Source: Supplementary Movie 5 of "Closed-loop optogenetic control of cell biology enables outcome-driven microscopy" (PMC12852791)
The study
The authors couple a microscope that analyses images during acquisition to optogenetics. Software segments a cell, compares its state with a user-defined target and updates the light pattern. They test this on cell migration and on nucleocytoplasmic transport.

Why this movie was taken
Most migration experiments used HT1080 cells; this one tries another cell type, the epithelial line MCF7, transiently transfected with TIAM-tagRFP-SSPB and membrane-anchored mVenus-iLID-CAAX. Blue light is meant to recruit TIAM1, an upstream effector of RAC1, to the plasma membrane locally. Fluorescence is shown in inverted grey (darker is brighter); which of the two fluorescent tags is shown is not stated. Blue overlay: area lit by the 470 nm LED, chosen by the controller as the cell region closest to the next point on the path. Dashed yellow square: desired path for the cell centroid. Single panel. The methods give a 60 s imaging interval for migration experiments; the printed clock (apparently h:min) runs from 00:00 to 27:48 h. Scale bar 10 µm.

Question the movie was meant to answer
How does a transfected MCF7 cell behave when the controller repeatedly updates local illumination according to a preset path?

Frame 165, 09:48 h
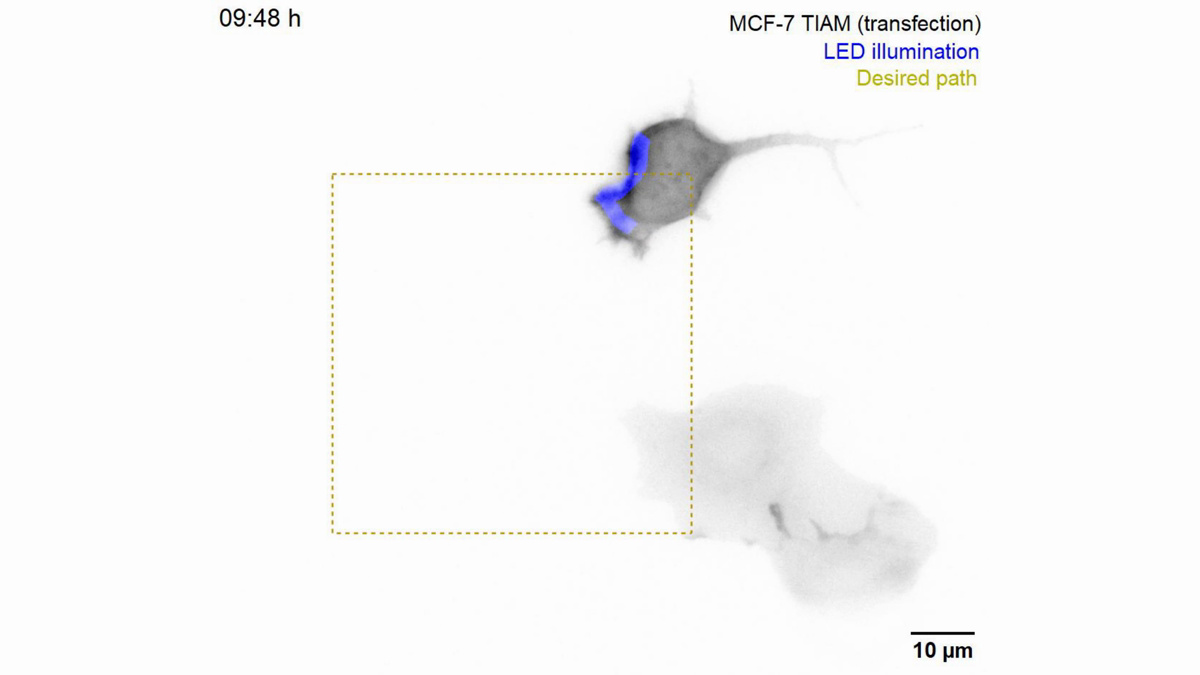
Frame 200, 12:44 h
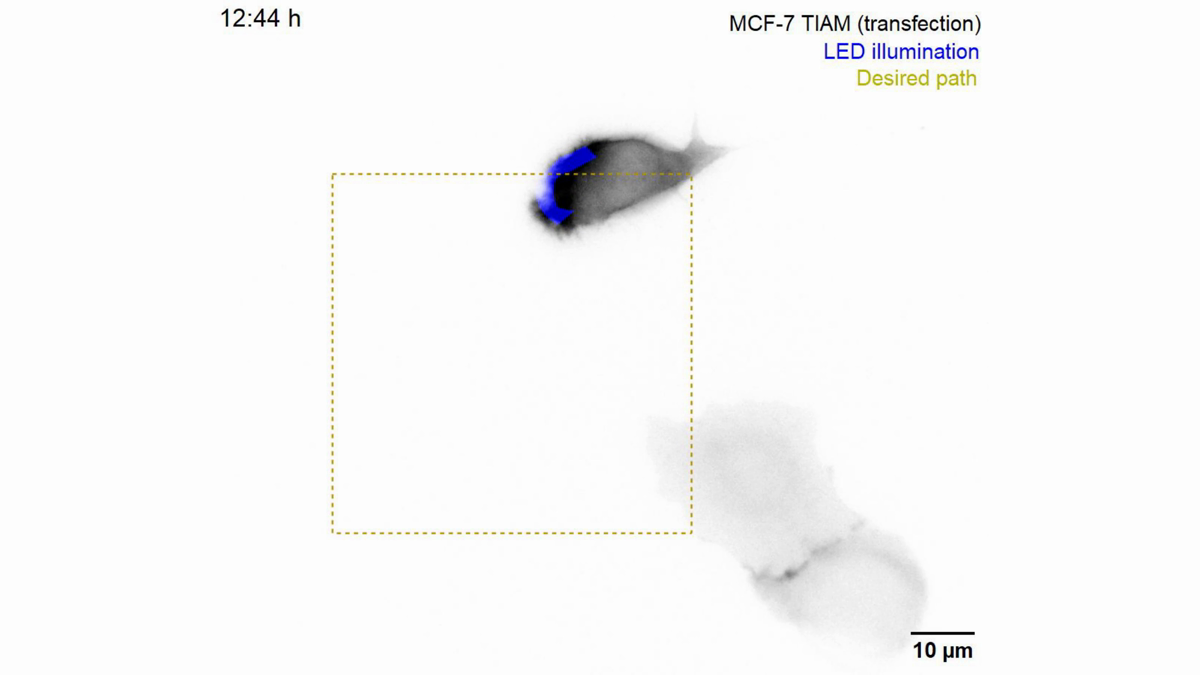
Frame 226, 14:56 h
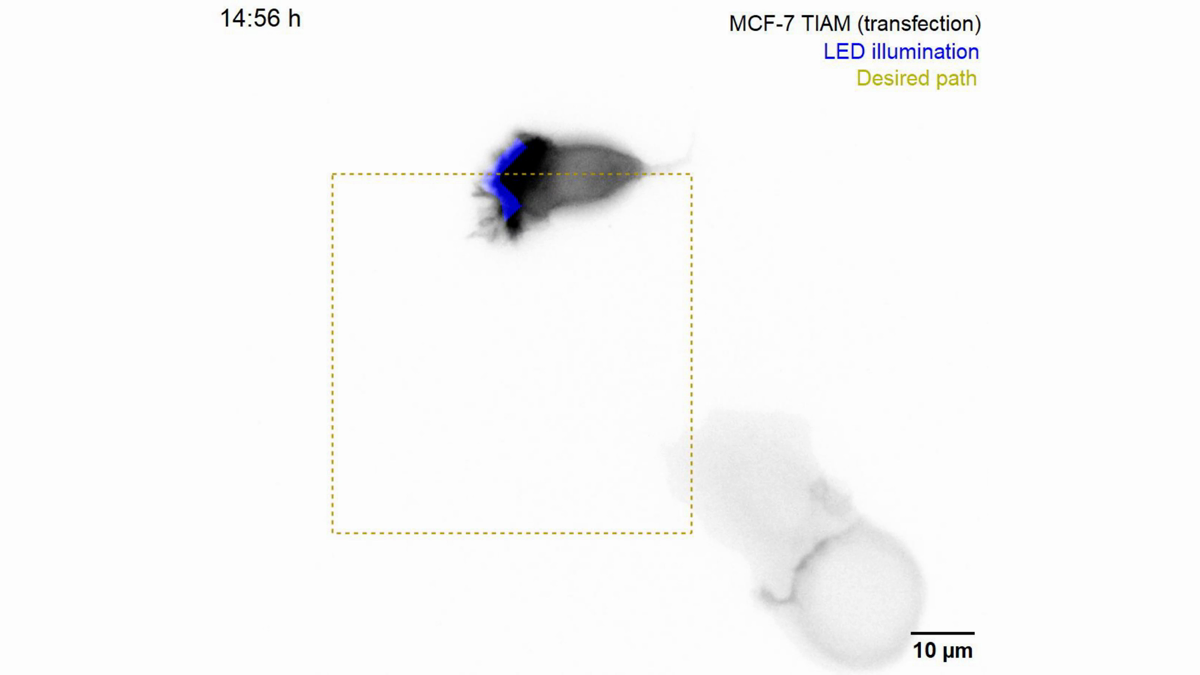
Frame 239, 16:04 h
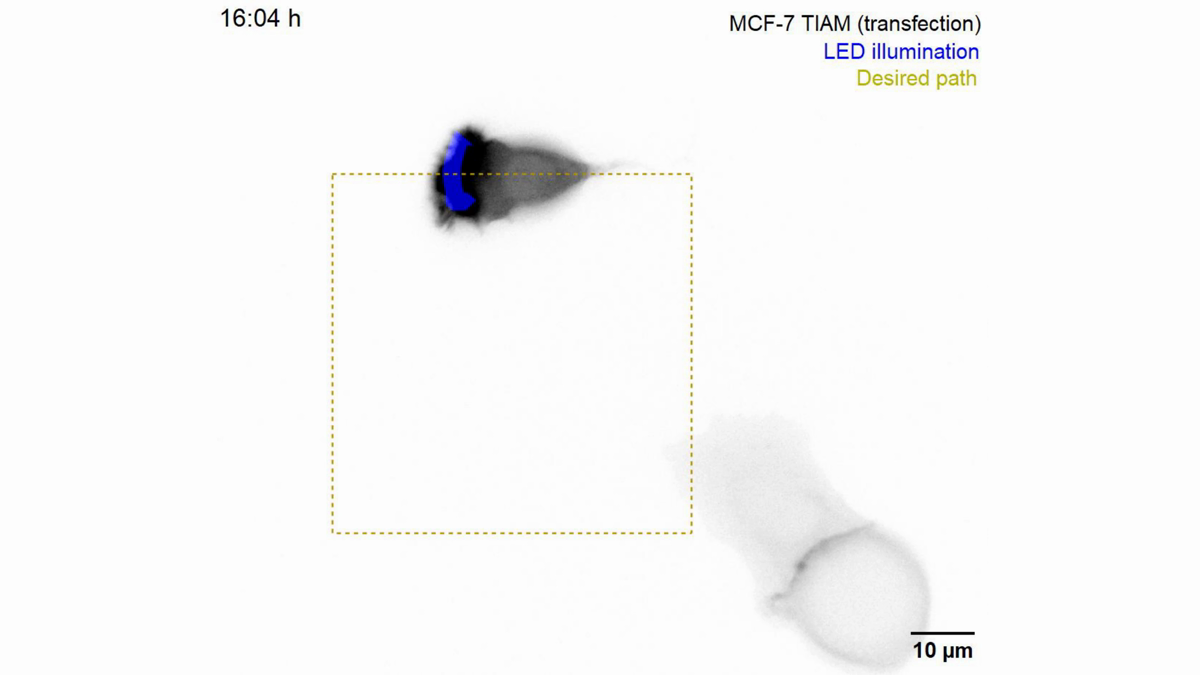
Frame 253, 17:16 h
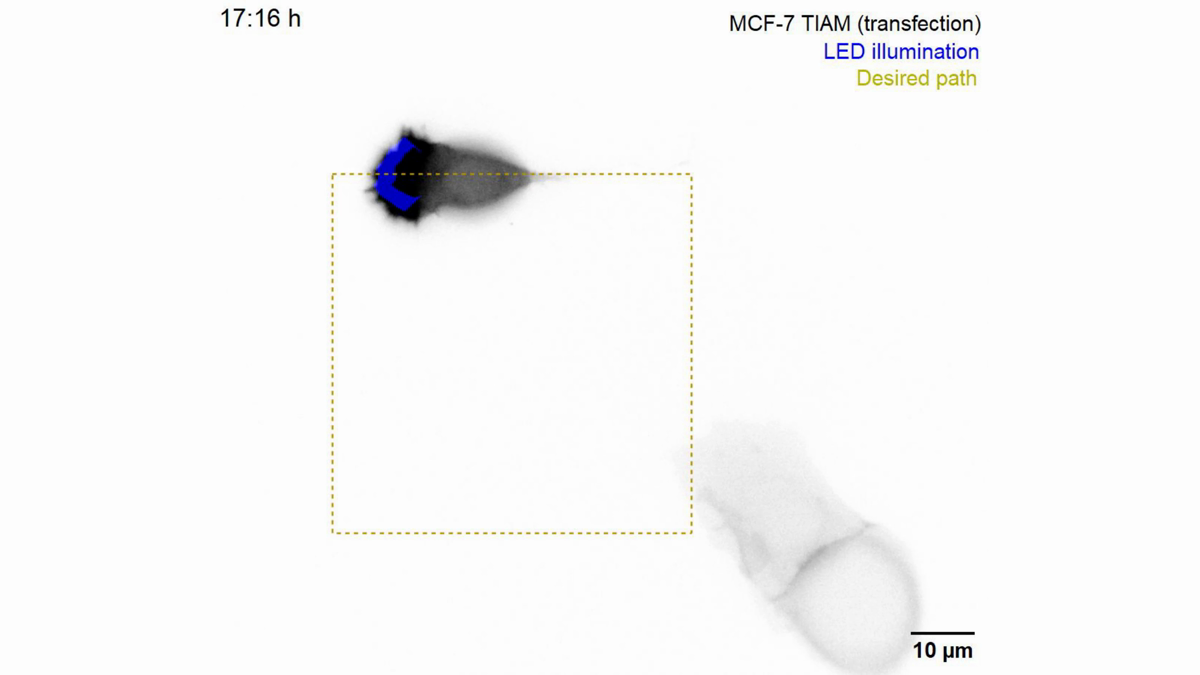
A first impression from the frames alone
Possible incomplete cell-in-cell (entosis-like) encounter: labelled cell wraps a round, nearly unlabelled body. Seen: the labelled neighbour's lobe comes to outline a smooth, nearly circular pale body about 20 µm across. A dense curved seam forms at its base and lasts roughly 12 h. Known: MCF7 is a classic entosis line, in which E-cadherin contacts and unequal actomyosin contractility let one cell enter another. Inference: the drape may be an attempted engulfment that stalls, rather than simple crawling over a neighbour. TIAM1 expression could bias the labelled cell to spread and act as the outer cell. No complete enclosure is seen, and a dim second labelled cell remains possible.

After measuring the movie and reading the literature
A cell drapes over a round neighbour, then retracts
In one event in one breast-cancer cell movie, an unlit labelled cell spreads over a hidden round body about 20 µm wide, outlines almost all of it for roughly six hours, then opens and rounds up, with no proof that it swallowed anything.

This rests on one event in one movie, and the decisive tests are missing: no z-stack, nuclear or membrane dye, DIC or dark control exists for it.

The cell of interest is not the steered one. Below it, an unlit labelled MCF7 cell sends a lobe to the lower right and meets something with almost no label. The lobe comes to outline a disc 18.6-21.2 µm across in 18 fitted frames. A seam persists on the near side for about 12 h. That much is seen.

How closed is the outline? In a strict repeat, all measurable angles carry a rim or seam in 9 of 9 frames from 210 to 285, about six hours, against 0.18-0.51 in the flat part of the same cell. But 7-17% of angles are hidden by the scale bar or image edge, and at a threshold of twice the interior the coverage is 0.67-1.0. By frame 307 it is 0.54. The microscope is epifluorescent, so a sheet over the top could look just as closed.

Whose label is it? The total stays within 702-809 thousand while area halves, and the distal signal falls from 12.5 to 0.5 as the cell withdraws. So the cap belongs mainly to the labelled cell. A faint ring beyond the lobe before coverage argues for a separate body, although it could be refracted light or trace label. Fits to it scatter from 6.9 to 18.2 µm, so where the body was during the approach is not established.

Is it entosis? For it: MCF7 does this in adherent culture, with escape in 4 of 13 followed cells; the outline nearly closes; and the host nucleus flattens beside the seam at frames 300-329. Against it: the body centre is no brighter than one lamella, at 0.80-0.92 in frames 200-285 and lower elsewhere, and no vacuole or full crescent nucleus is seen. The Y-shaped seam from frame 302 suggests ordinary contacts with a third cell. I favour draping over a rounded neighbour (about 0.6) over a stalled entotic cup (about 0.22).

From frame 335 the labelled cell rounds up. It overlaps the body footprint, leaves, and overlaps slightly again. No lasting enclosure is shown.

A TIAM1 effect is untested. Two other movies, sampled, show no such structure, in another cell line. The paper does not report the event. The nearest work, PMC5624876, already describes reversible cell-in-cell events in MCF7. What remains new is one unproven further example.

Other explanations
1. Incomplete entosis, labelled cell as outer cell: about 0.22. For: MCF7 enters entosis in adherent culture; round body; closed measurable outline in 9 of 9 frames f210-285; the host nucleus flattens beside the seam at f300-329; it reverses. Against: the body centre is no brighter than one lamella, no vacuole is seen, and the flattened nucleus does not wrap the body as a full crescent. Which cell drives the movement is unresolved; the body centre shifts at most about 2.4 µm in f200-253 but is not reliably tracked earlier.
2. Side-by-side junction with a dimly labelled second cell: about 0.1. For: junction-like seam, Y shape from f302 suggesting a third unseen cell, and the faint ring could be the body's own trace label. Against: the pale cap signal disappears with the retracting cell at constant total.
3. Vacuole or blister of the labelled cell: about 0.05. Against: a ring is visible outside the lobe before coverage and distally after retraction.
4. Optical or display artefact: about 0.03. Against: coherent for more than 100 frames, and the flat-cell control gives 0.18-0.51 rim coverage.
LATE PHASE: the labelled cell rounds up with retraction fibres. Its dark area overlaps a fixed body footprint by 0.64 at f353, 0.06 at f370 and 0.22 again at f375. Mitosis, stress and detachment cannot be separated; lasting internalisation is not shown.

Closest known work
NEAREST: PMC5624876 (opened, passages read), adherent MCF7 and A431 entosis. Same: round inner body, flat MCF7 host, displaced host nucleus, exit of the inner cell in 4 of 13 followed cells. Differs: complete enclosure shown by electron microscopy, entotic vacuole, crescent nucleus. Left as new: only one more possible, unproven partial example, in a TIAM1-construct-expressing cell.
PMC5505699 (opened, passages read): MCF7 adherent entosis coincident with division. Differs: a mitotic cell enters; mitosis of this body is unseen.
PMC8885815 (opened, passages read): ROCK-dependent trapping of MDA-MB-231 cells in RPE1, often resolving within hours. Differs: other cell pair, confocal.
PMC10907354 (opened, passages read): review; the inner cell's Rho/ROCK contractility drives entry.
PMC12524069 (abstract in search only, not opened): MCF7 entosis, stiff inner and softer outer cell.
Three searches returned no paper linking TIAM1 in the outer cell to draping.

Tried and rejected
The high-gain viewer washed the inverted image out. Rim-to-centre ratio cannot separate half from full shell. The first rim coverage was lenient near the scale bar and image edge; the strict repeat with a flat-cell control replaces it as the basis for closure. The faint-ring circle fit failed as a test of body position before coverage, so my earlier claim that the lobe climbs onto a stationary body is withdrawn. My earlier statement that no nuclear deformation is evident is also withdrawn: the nucleus flattens late. Sharpness did not settle whether f331-334 is a focus change (neighbour 0.42-0.43, controlled cell 0.58 to 0.54). Overlap uses a fixed footprint.

